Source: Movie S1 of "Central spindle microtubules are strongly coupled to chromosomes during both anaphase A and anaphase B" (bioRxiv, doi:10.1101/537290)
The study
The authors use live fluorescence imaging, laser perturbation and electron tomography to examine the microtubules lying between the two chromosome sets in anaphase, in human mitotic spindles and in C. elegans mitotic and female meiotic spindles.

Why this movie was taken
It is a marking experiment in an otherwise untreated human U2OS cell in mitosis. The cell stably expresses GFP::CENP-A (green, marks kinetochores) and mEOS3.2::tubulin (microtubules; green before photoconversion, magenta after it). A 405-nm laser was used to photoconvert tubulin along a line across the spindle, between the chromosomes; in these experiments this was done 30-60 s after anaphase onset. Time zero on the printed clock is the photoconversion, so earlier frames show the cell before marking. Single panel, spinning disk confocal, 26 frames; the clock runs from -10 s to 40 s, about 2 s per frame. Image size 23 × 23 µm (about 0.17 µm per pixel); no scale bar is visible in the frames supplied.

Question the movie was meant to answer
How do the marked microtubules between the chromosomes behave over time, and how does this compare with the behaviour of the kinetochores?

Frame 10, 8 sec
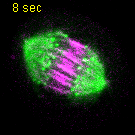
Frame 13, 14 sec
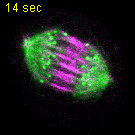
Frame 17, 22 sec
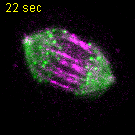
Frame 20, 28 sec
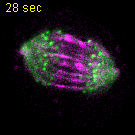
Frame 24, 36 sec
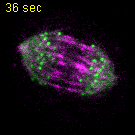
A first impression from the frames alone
The mark splits earlier than two full-width stripes sliding apart should allow, pointing to short overlaps or loss of marked polymer at the equator. Seen: the stripe measured about 3 µm at half brightness at 0 s (core 2-2.5 µm). It already has two peaks about 1.6 µm apart at 16 s and clear gaps at about 2.3 µm by 22 s. Later central segments look roughly 1-2.5 µm long, and the weaker ones are clearly shorter than the original stripe. Geometry: two 3 µm stripes offset by 1.6 µm would still overlap and be brightest, not dimmest, in the middle. Two Gaussian stripes of that width would not show two peaks until about 2.5 µm apart. My notes treated the delay as expected, but the split is too early for simple sliding. Inference: many plus ends may lie inside the marked band, so each polarity carries a short mark and the antiparallel overlap is narrow, perhaps under 2 µm. Alternatively, marked polymer near plus ends is lost while the remainder slides. The split time then carries information on overlap length as well as speed. Separation extrapolates to only about 0.2-0.5 µm at 0 s, so sliding need not have started late.

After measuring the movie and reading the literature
Mark split looks early because stripe is overexposed
In this one dividing cell, the marked stripe of microtubules starts to split about when sliding of its true narrow shape predicts, because overexposure had made it look about 3 µm wide, but its centre later becomes dimmer than simple sliding predicts, for reasons not yet tested.

Not settled first: this is one cell in a clipped display movie. After correcting the stripe's width, its centre is still 8-15% dimmer than sliding predicts at 18-22 s and 33% dimmer at 40 s. Raw data, depth stacks and other marked cells, which could explain this, are not available.

In anaphase, microtubules of opposite polarity interdigitate between the separating chromosomes, so a tubulin stripe drawn across them should become two as the halves slide apart. The first reader judged that a 3 µm stripe split too soon, and proposed overlaps under 2 µm or loss of marked polymer at the equator.

The split is real: peaks lie 1.62 µm apart at 16 s, and 4 of 4 bundle bands show a gap between 20 and 24 s. The width is not. At 0 s, 486 pixels are at the display ceiling. Correcting for clipping reduces 3.7 µm to 2.2 µm, and the paper's Fig 2D trace is about 1.9 µm.

I slid two copies of the stripe apart and predicted the centre from the flanks alone. At 16 s the corrected stripe predicts 158 against 156 observed; the clipped stripe predicts 184. So the early start needs no special biology. At 18-22 s the correction removes only about half the mismatch.

Is the overlap short? Profile shape alone does not decide: with separation free, early frames fit narrow and broad mixing almost equally (rms 6.0-7.2). My earlier rejection relied on a fixed sliding speed. A roughly 2 µm overlap would need 2.15 µm/min per side, while kinetochores move at 3.3 and intact sliding needs 3.1. Narrow overlap is therefore unlikely, not excluded.

The late profiles do prefer thinning or loss towards the plus ends over a broad region (rms 5.5 against 10.1), but that also implies slower sliding, 2.3 µm/min, and a curved haze absorbs much of the preference. Which of these empties the centre is untested.

The paper plots this split and uses it for sliding speed; I found no overlap-length or loss analysis there. Its tomography found no microtubules spanning the whole gap, so ends do lie there. The nearest paper opened, PMC8098747, photoactivates the RPE-1 midzone and measures sliding and stability. What remains as possibly new is the late central deficit alone. The headline of an early split is mainly a display artefact; the equatorial-loss option keeps limited support.

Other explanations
(1) Loss of marked polymer near plus ends, or a broad fall in opposite-polarity microtubules: about 40% as an added contribution after 18 s. For: late profiles prefer a crossover l = 2.5 (rms 5.5) to complete mixing (10.1), and synthetic complete mixing was correctly recovered late; row-block resampling chose l 2.5-5 in 8 of 8 draws with either haze setting. Against: it implies 2.3 µm/min per side, slower than kinetochores at 3.3; curved haze brings complete mixing from 10.0 to 6.8 late, against 5.1; early block resampling with curved haze chose complete mixing in 7 of 8 draws.
(2) Overlap under about 2 µm: about 10%. NOT excluded by profile shape: with separation free, early rms for l = 0.5, 1, 2.5 and complete mixing is 7.2, 6.8, 6.0, 7.0, so the rejection in checks depended on fixing a sliding speed near that of chromosomes. Against: l = 1 needs separation 0.5 µm at 8 s and only 1.1 µm at 22 s, slope 2.15 µm/min per side overall, well below kinetochores at 3.3; at the paper's mean tubulin speed its early rms is 19.1 against 7.8 for l = 2.5 and 9.7 for mixing. The paper's speed was itself read from peak spacing, so this is not fully independent.
(3) Uneven haze as marked tubulin redistributes and the 0 s skirt disperses: about 50% as a contributor to the late deficit. Flanks rise from 29 to about 80. Against: it does not remove the preference fully.
(4) Focus breaks: about 5%; 4 of 4 bands split within 20-24 s, but no z data exist to test it.

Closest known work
Nearest opened: PMC8098747 (passages), RPE-1 midzone photoactivation with 0.5 µm spots along a line across the spindle; sliding measured as lengthening of the activated region and stability as signal kept at 30 s. Same kind of experiment; in the passages read it does not derive overlap length or central loss from split time. PMC8500333 (passages): overlaps about 2 µm in animal cells, PRC1 peak shortening to about 1.7 µm, not reliably measurable before about 3 min of anaphase; bears on overlap length, uses PRC1. PMC6616649, PMC10634869: titles and abstracts only. Left as possibly new: only the late central deficit, unexplained, in 1 cell.

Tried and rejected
Clipped 3.7 µm width as stripe width: rejected. My first claim that narrow overlap is rejected outright: withdrawn, as it needs the sliding speed fixed. My first in-sample centre prediction: replaced by the held-out test, which shows a larger deficit. Early-window injections with separation free recovered l = 1, 2.5 and complete mixing, so the flat real scores reflect profile mismatch, not an inert test. Free-width fits after 24 s scatter 0.5-1.6 and are not interpreted. Pedestal-subtracted templates weaken all model preferences. Single-bundle segment lengths are threshold-sensitive. Tests that cannot be run: raw unclipped data, z stacks, other cells, narrower or wider marks, PRC1 or plus-end positions.

